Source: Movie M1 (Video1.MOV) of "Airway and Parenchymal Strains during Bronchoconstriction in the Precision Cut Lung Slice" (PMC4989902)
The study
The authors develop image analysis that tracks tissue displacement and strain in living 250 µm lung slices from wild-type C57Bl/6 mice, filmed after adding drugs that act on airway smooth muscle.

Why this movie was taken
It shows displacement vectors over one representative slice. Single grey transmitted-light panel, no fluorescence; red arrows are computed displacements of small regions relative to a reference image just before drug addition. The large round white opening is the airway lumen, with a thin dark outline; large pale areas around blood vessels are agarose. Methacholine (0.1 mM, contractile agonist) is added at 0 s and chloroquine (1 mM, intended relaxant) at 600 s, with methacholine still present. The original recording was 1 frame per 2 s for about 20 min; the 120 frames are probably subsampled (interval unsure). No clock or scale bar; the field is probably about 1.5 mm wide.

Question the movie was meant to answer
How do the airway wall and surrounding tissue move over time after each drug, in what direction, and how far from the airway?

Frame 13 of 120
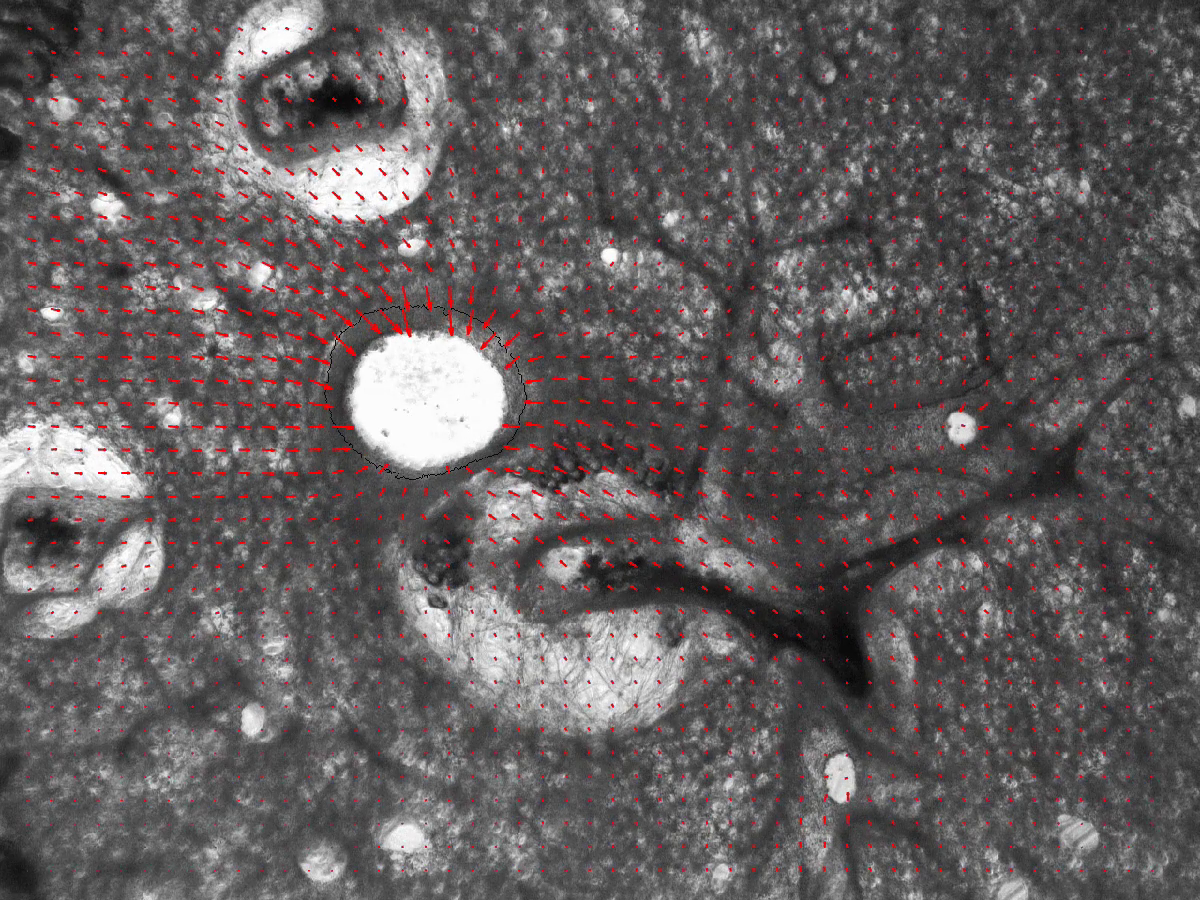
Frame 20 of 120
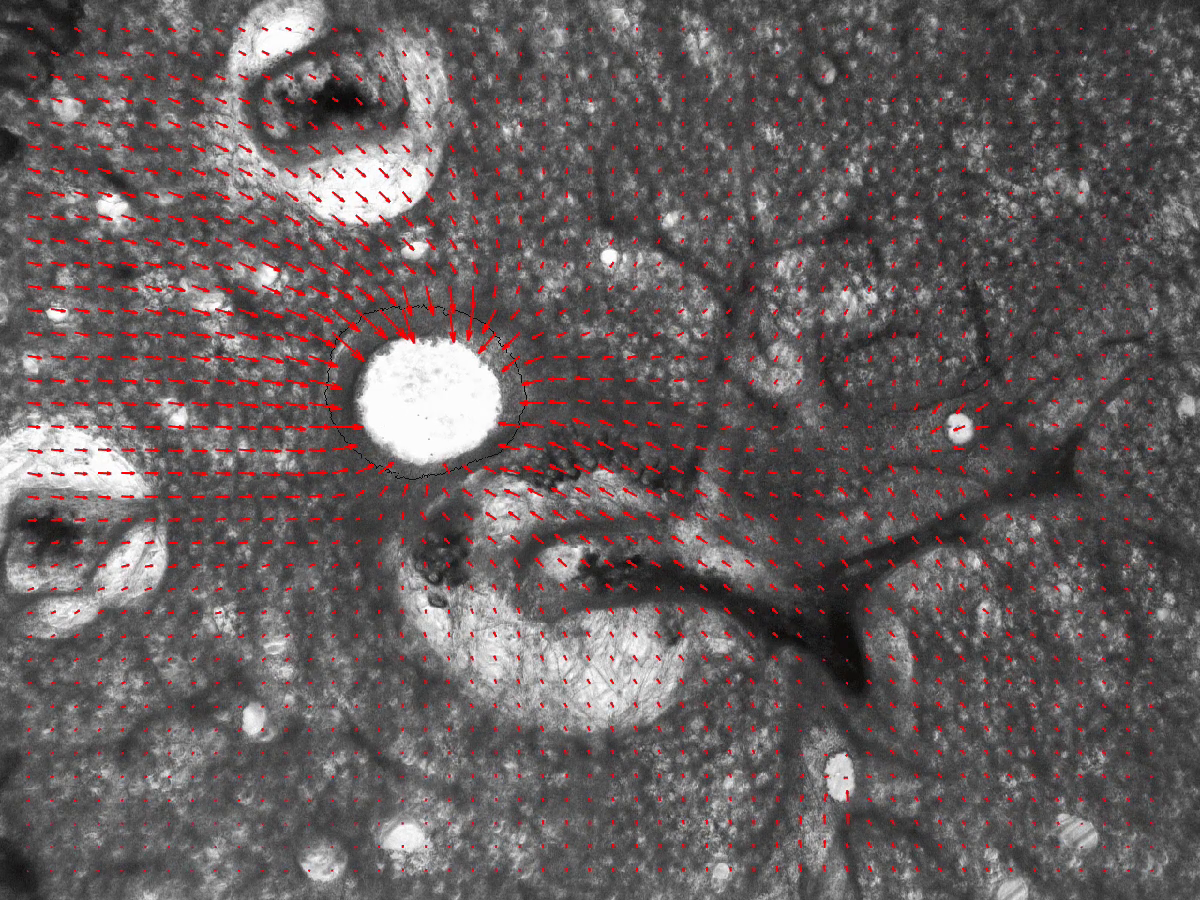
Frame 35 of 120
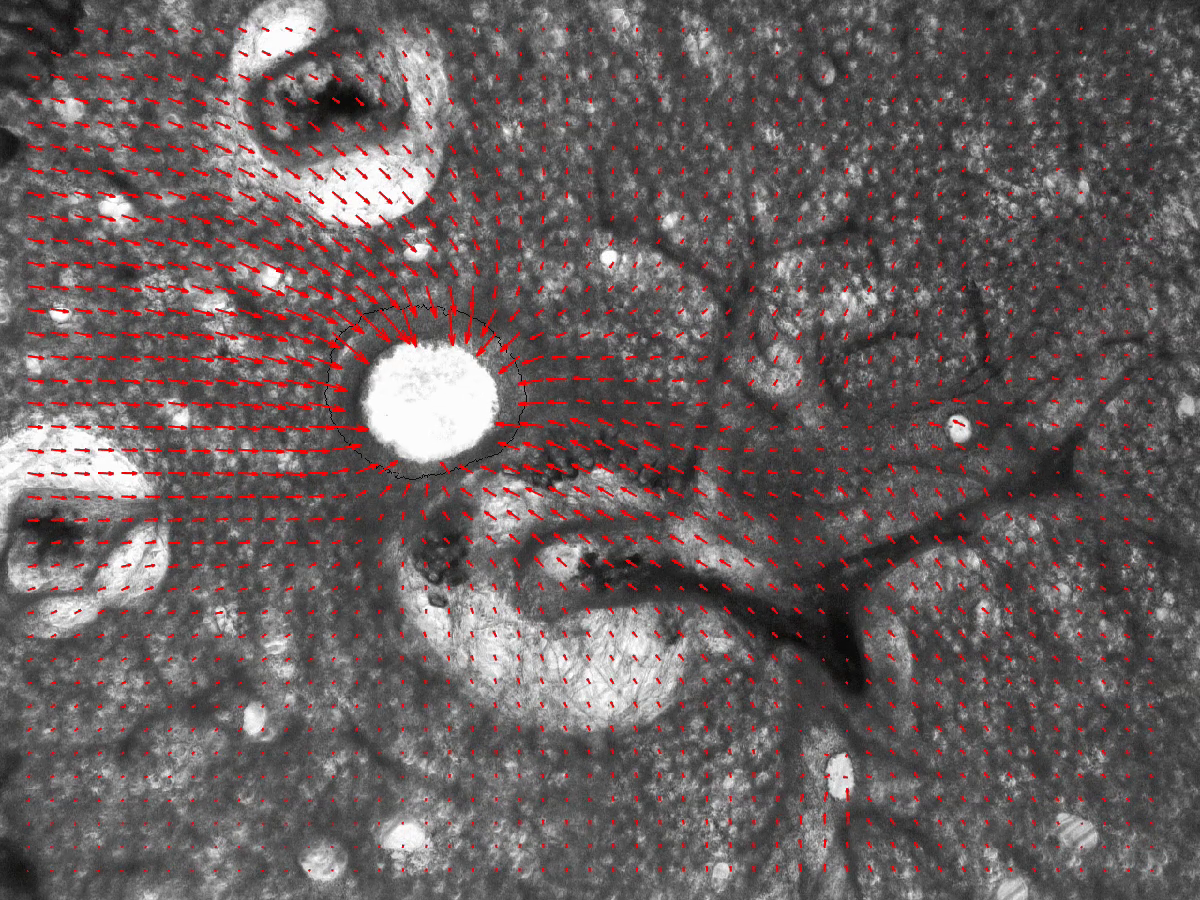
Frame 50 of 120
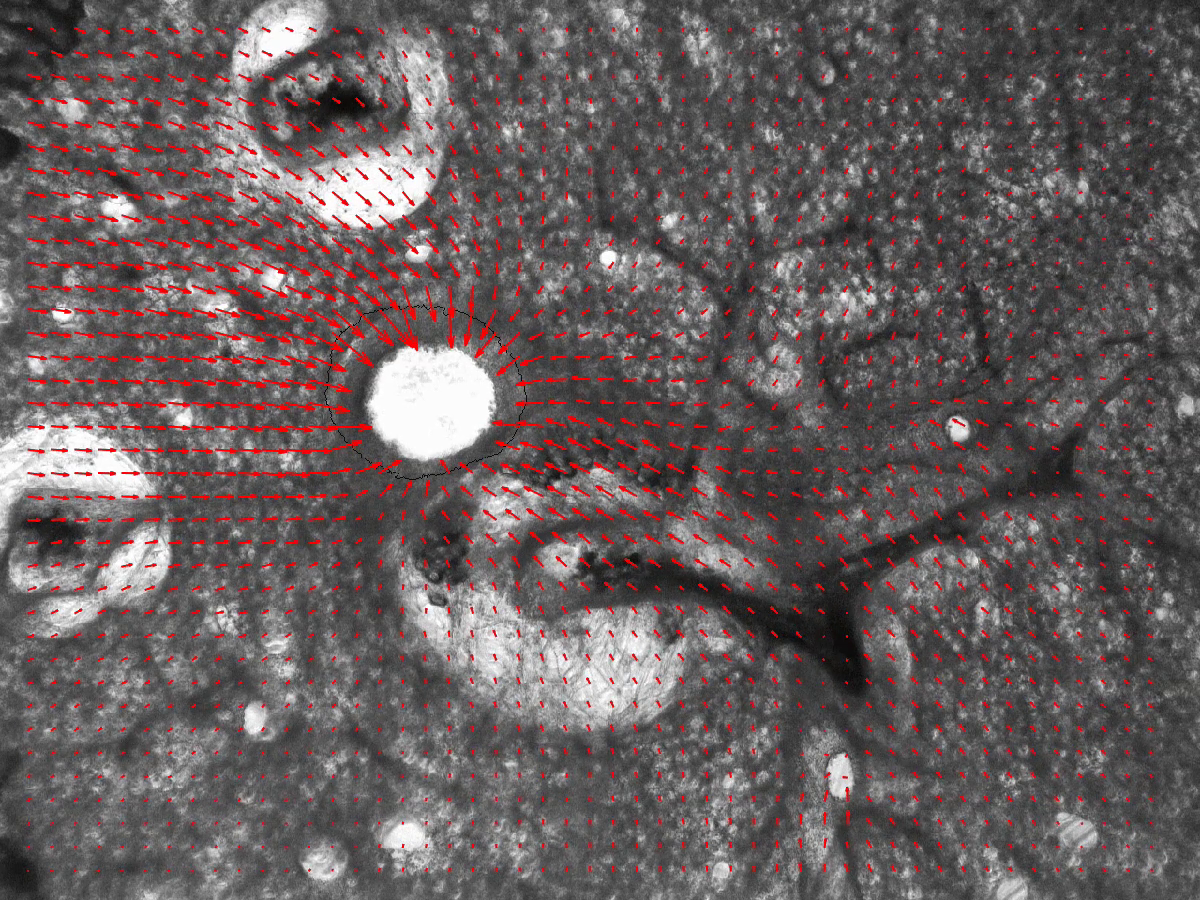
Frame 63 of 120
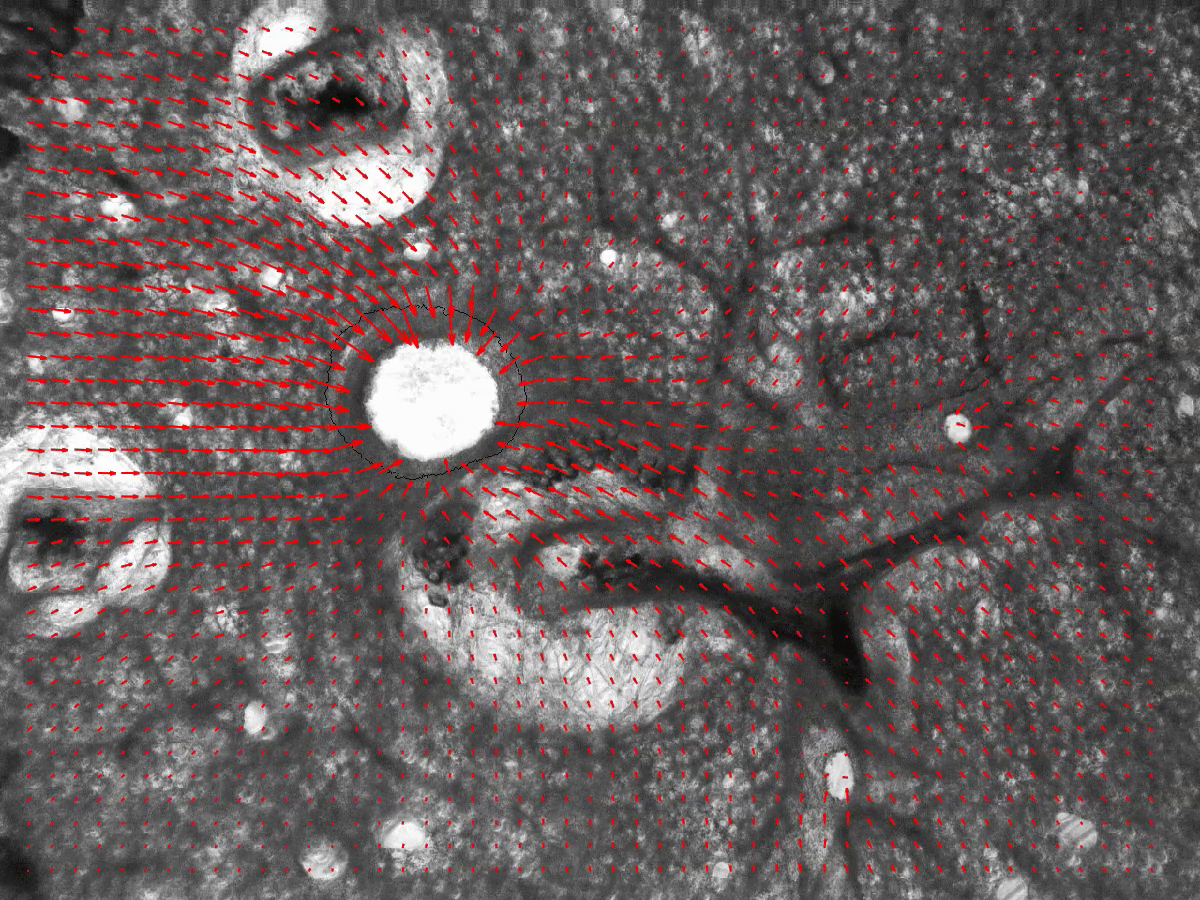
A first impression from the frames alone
Tissue on the mobile side returns by a different path, and a simple fixed offset may already be present in early relaxation. Seen: at similar near-wall displacement the distant tissue is not in the same state. In frame 13 near-wall tissue had moved about 19 µm and tissue near the edge about 12 µm. In frame 65, during recovery, the region lies 17-22 µm from its start, and by frame 69 it is almost uniform at 10-12 µm. About 7 µm of near-parallel displacement then persists from frame 84 to 120. Inference: subtracting 7 µm from frame 65 leaves roughly 10-15 µm, close to the two-thirds far-to-near ratio of the contraction phase if the smaller value is the distant one. This suggests elastic recoil added to a shift made before or during early relaxation, not slow creep back. Slippage of the slice, a lasting matrix change or a pull from outside the field would all fit. A lasting offset would bias any strain or reversibility measure that uses the original reference image.

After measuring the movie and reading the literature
Squeezed lung tissue returns but stays shifted sideways
In this one lung slice, tissue to the left of a contracting airway springs back when the airway reopens but stops about 7 micrometres from where it started and stays there to the end of the film, while tissue above and to the right returns almost fully; why it stays shifted, and when the shift began, could not be settled.

The cause of this effect and its starting time could not be established, and there is only one slice with one cycle. What is secure is the movement itself.

When the airway contracts, tissue on its left is dragged much further than tissue elsewhere. I tracked the tissue texture, ignoring the printed arrows. At frame 13, tissue near the wall had moved 18.5 µm and tissue near the field's edge 11.2 µm. At frame 65, during relaxation, the values were 20.9 and 16.4 µm, and from frame 84 both sat near 7 µm. The return path differs from the outward path in 6 of 6 rows. A rightward shift above 3 px remained in 49 of 50 left patches, 0 of 60 right and 0 of 35 above the airway. Subtracting background motion changes nothing, and the jerk at drug addition is small and opposite. The controls are not perfect: right-hand tissue shows a loop of up to 0.95 px, and the top and right walls loop against lumen size in the opposite sense.

The return is nearly a straight line ending at a plateau that does not decay in the last 300 s. A simple lag fails. Elastic recoil plus a persistent offset describes the data well, as the first reader proposed. With linear coupling the offset seems to build up during contraction, and this fits better in 20 of 20 far patches; with curved coupling an offset appearing at frames 63-65 fits as well or slightly better. The reader's "before or during early relaxation" is therefore as precise as the data permit.

The leftover shift is flat in 21 of 21 patches across the middle rows but falls off above and below, so it is not a wholly rigid block. The lumen stays about 9% smaller in area, but at that size during contraction the far tissue had moved only about 1 px, against 5.9 px now, so muscle tone explains a minor part.

Slip under the mesh is the simplest cause, about even odds, but mesh and dish are out of view. Yielding at the margins or events outside the field remain.

The reader's warning about strain is too broad: a uniform shift cancels on differentiation, as the paper says, leaving displacement measures and the margins affected. The nearest opened paper is the source itself. It warns of sliding and reports residual strain, but none of its seven figures or S1-S5 plots displacement after relaxation. This is a caution for lung-slice mechanics, not established lung biology.

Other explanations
1. Viscoelastic lag or creep back. For: far lags near in the first frames; curved coupling cannot be separated from rate effects in one cycle. Against: lag-only rms 1.19 px; final far (5.9) equals or exceeds near (5.6); no far decay over ~300 s; late slope falls to 0.47, then about 0. Full explanation 8%; recovery over much longer times not excluded.
2. Residual airway tone. For: lumen about 91% of initial area, diameter 4.5-5% smaller on both axes. Against: at that lumen size on loading, interpolating a check, near was ~2.3 and far ~1.1 px, not 5.6 and 5.9. Partial contributor; main cause 10%.
3. Lasting change in matrix or agarose, or yielding at the block's margins (vessel cuffs, septa). For: graded lower and upper margins; residual strain reported by the authors. Against: hardly any residual strain along rows 290-370. 20%.
4. Push or pull from outside the field, or a free slice edge. Not testable. 10%.
5. Camera drift or the drug-addition jerk. Against: left +5.9 px while right is -1 px; jerk opposite and about 1 px. Under 2%.
6. Arrow or optical-flow artefact. Against: independent tracking agrees. Under 2%.

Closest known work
Nearest, opened: PMC4989902 (source). Same recording; it reports residual strain and a sliding caveat. Left as new: the far-versus-near loop, the ~7 µm persistent one-sided shift, and its count by region.
PMC5209351 (opened, matching passages): mouse slices under mesh and washer; incomplete reopening with chloroquine after elastase, attributed to lost recoil; lumen area only.
PMC7960642 (opened, searched for hysteresis, viscoelastic, residual, slip, adhesion, creep): only a reference-list passage returned; no matching result found.
PMC3995634 (abstract opening only): chloroquine relaxation in mouse slices.
Not available, so not tested: PMC2904096, PMC5329043 (corrigendum).
Seven searches returned no title or abstract opening describing this; full texts were mostly not read.

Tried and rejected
OpenCV flow (not installed), replaced by masked template matching. Drift subtraction: loop unchanged. Pure lag: rejected. My earlier claim that the offset was acquired before relaxation: weakened, because curved near-far coupling fits a relaxation-time offset as well or better. Idea that the shift itself causes the authors' residual radial strain: not supported, since the residual arc in Video3 also runs along the top wall, where tissue is nearly back; not tested quantitatively. Some patches at the lumen and vessels mis-track; three outliers remain in the residual map, and the right-hand control range (-4.8 to 0.2 px) includes mis-tracking.

